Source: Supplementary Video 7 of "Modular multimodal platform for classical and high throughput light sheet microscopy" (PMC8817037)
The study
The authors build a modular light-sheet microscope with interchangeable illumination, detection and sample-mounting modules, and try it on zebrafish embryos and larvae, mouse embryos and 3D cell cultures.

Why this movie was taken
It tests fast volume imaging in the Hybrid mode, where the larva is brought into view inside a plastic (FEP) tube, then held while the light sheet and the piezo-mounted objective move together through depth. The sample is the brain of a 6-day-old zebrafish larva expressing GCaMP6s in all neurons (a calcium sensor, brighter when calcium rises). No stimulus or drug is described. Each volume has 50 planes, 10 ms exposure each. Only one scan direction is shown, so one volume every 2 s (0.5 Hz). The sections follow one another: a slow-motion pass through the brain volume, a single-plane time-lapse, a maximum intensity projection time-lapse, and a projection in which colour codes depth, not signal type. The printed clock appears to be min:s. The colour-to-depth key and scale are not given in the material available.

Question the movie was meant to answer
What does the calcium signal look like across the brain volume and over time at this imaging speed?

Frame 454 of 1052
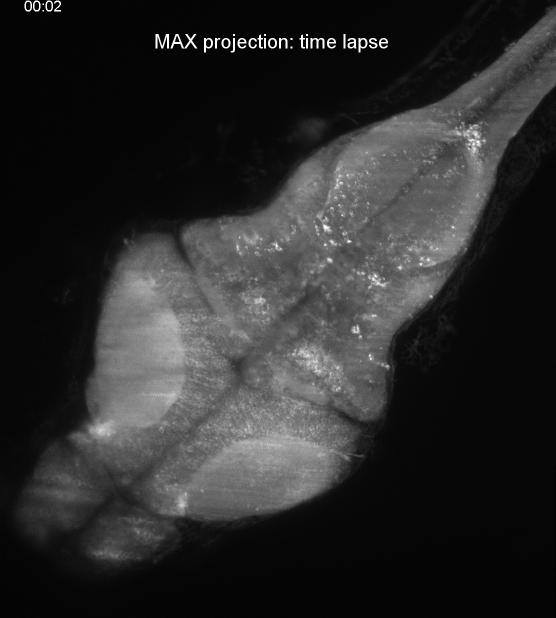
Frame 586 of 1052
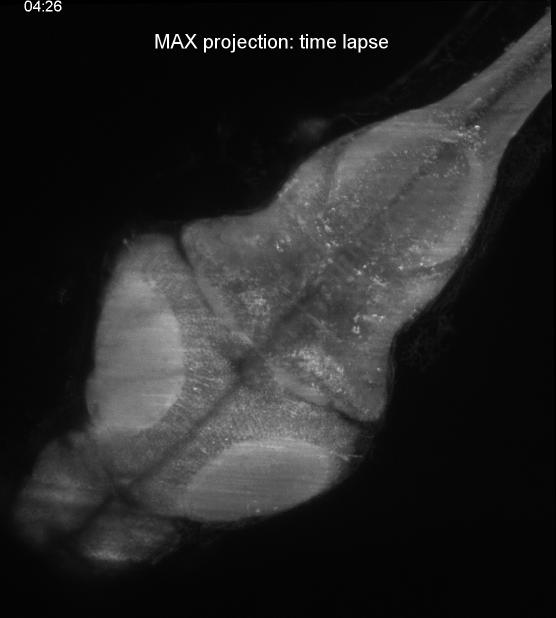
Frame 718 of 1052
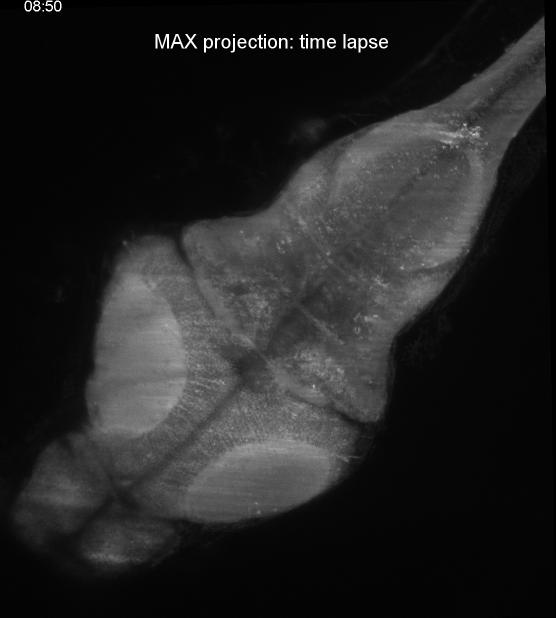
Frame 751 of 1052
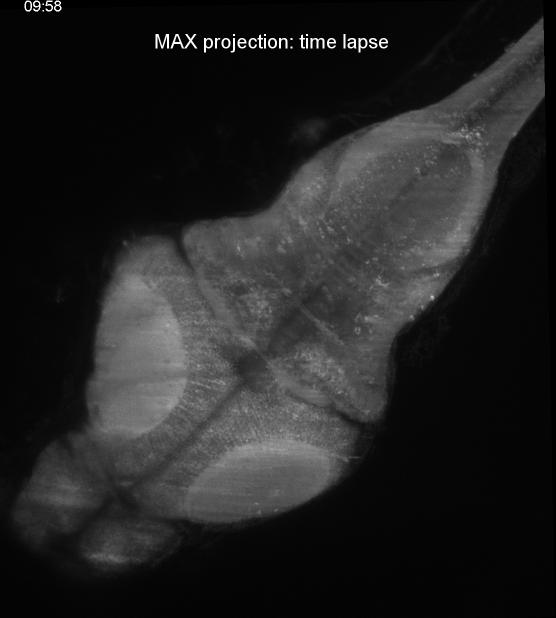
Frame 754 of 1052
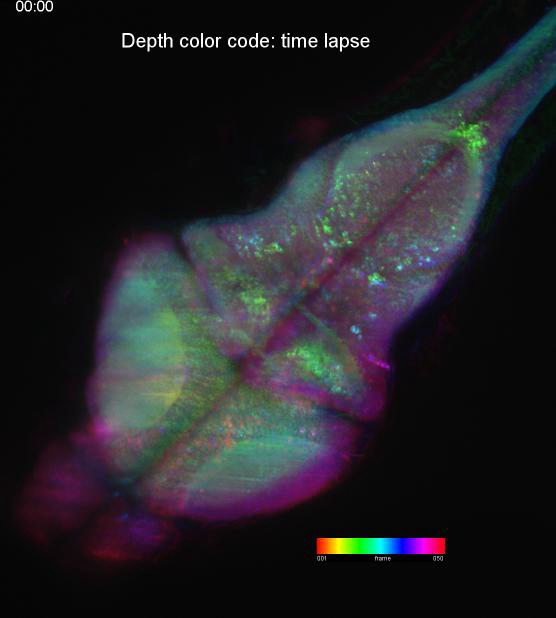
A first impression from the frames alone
Mirrored marginal spots flash repeatedly on a similar schedule. Frames show repeated brief flashes on both margins across ten minutes (for example about 01:22-01:24, 02:50, 07:22, 08:22-08:26, 09:06-09:26), usually within about 12 s of each other. The single plane shows only the nearer spot. Established: cranial sensory ganglia and lateral hindbrain neurons lie in paired lateral positions, and GCaMP6s reports their firing. Inference: paired cells share an input such as gill, jaw, heart or body movement. Caution: both sides flash about every 40 s, so a plus-or-minus 12 s window would often match by chance, and the coupling needs a proper null test.

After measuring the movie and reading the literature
Mirrored hindbrain cells burst, perhaps loosely together
In one resting fish larva, small mirror-placed rows of cells at the two edges of the hindbrain burst roughly every 45 seconds, and 10 of 12 bursts on one side fell within 12 seconds of a burst on the other, which is suggestive but not secure evidence of a link.

What cannot be settled comes first. There is one larva, one ten-minute recording, no film of gill, jaw, heart or tail, and no atlas or marker. So the cause of these flashes and the identity of the cells are untested, and the reader's idea of a shared body input remains a guess.

What is seen is clear. Each outer edge of the hindbrain carries a short row of soma-sized spots: four on the far margin, three plus an inner one on the near margin, where the reader saw a single spot. All three near-margin row spots reflect across the midline to within a few pixels of far-margin spots, and the animal's roll accounts roughly for their different depths. They are probably counterparts, although the symmetry is incomplete: the near inner spot follows its row (r 0.84) while its partner does not (r 0.11).

The flashes are calcium-like and not movement. Alternate volumes in the two projections agree, peaks reach dF/F about 1, neighbours stay nearly flat and shifts stay below 0.1 pixel. Frame decorrelation does rise weakly at onsets, perhaps because of the flashes. Twelve near-side and 14 far-side bursts occur at mean intervals of 46-47 s. Three near cells and two far cells fire almost together (r 0.89-0.94); the other two far cells are looser, one firing only six times.

Is there coupling across the midline? Ten of 12 near-side bursts have a far-side burst within 12 s (53% expected, p 0.015), and 10 of 14 the other way (48%, p 0.043). Correlation peaks at 0.36, far side 8 s later, p 0.002-0.004 against three surrogates; only 3 of 187 other cells match the near row better and none the far row. Against this, the first half shows nothing significant (p 0.26), zero lag gives p 0.06, 6-s matching fails, and unrelated cells pass the same shift test at 7-9% instead of about 1%. The association was also found and tested in the same data. I put genuine coupling at 0.5, with chance coincidence of two similar rhythms at 0.45.

The paper uses the movie to show speed; Figure 5L and Supplementary Figure 11c are static, and no activity is analysed in what I read. The nearest result opened is the anterior hindbrain's paired clusters, which alternate strongly. Left as new, for one fish, are the marginal place, few cells and loose in-phase timing. Decisive tests are the original volumes, atlas registration, more larvae and simultaneous filming of movement.

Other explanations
1. Two independent burst groups of similar rate coinciding by chance. FOR: first half p 0.26, lenient null, loose lag, unmatched bursts. AGAINST: surrogate p 0.002-0.004, onset p 0.015 and 0.043, phase-in-cycle p 0.002 (n 12) and 0.028 (n 13). About 0.45.
2. Motion, moving skin or debris. FOR: marginal position; frame decorrelation rises weakly at onsets (p 0.02, 0.007), possibly the flashes themselves. AGAINST: fixed positions, dF/F near 1, shifts at most 0.08 px, flat margin controls. Below 0.05.
3. Display or repeated frames. AGAINST: alternate-volume series agree and L1 shows in the single plane. Below 0.03.
4. Identity: sensory ganglion beside the brain (reader's idea), about 0.35; lateral hindbrain neurons, about 0.45; other or fibres, about 0.2. No test separates them.
5. Global brain drive. AGAINST: mean of other cells correlates -0.02 with L and 0.04 with R.
6. The known hindbrain oscillator. AGAINST: anterior, strongly antiphasic clusters versus few marginal cells loosely in phase. Below 0.05.

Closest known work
NEAREST: PMC4841782 (opened, passages): two bilateral anterior-hindbrain clusters, spontaneous, highly antiphasic, tied to turning. Same: paired spontaneous hindbrain clusters. Left as new: marginal position, few cells, loosely in-phase timing, all from one fish.
PMC5608914 (opened): hindbrain oscillator, alternating left and right modules tied to gaze; about 20 s period when driven by periodic light.
PMC9112283 (opened): spontaneous lateral-line hair cell and efferent activity, correlated across neuromasts on one side; left-right timing raised, not measured. Differs: peripheral.
PMC5529444 (opened): elavl3:GCaMP6s light-sheet larvae; baseline activity in hindbrain regions as regional averages.
PMC7607007 (opened): pectoral-fin sensory somas in lateral r7/8; anatomy only.
PMC8996543 (opened): forebrain resting activity; not comparable.
PMC9522796 (abstract only): neonatal mouse trigeminal ganglion, neighbouring cells correlated.
Ten searches found no paper on slow bursts in mirrored marginal hindbrain rows; whole-brain datasets may contain them unlabelled.

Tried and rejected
Strict synchrony: zero lag p 0.06, within 6 s not significant. Motion and global drive. Claim that every row cell fires as one unit: dropped, because R3 fires 6 times and R4 is looser. Other followers: (395,323) with L r 0.41, and (345,277) with L r 0.39-0.41; R3 follows L (p 0.07) and right inner follows both L and R at 12 and 4 s lag (p 0.004 each), R5 follows L (p 0.004); all post hoc, not claimed. The three slow-motion passes show no lit row. Identification not possible without an atlas. Pixel size roughly 1.2 um from Fig. 5L, assuming the same view.

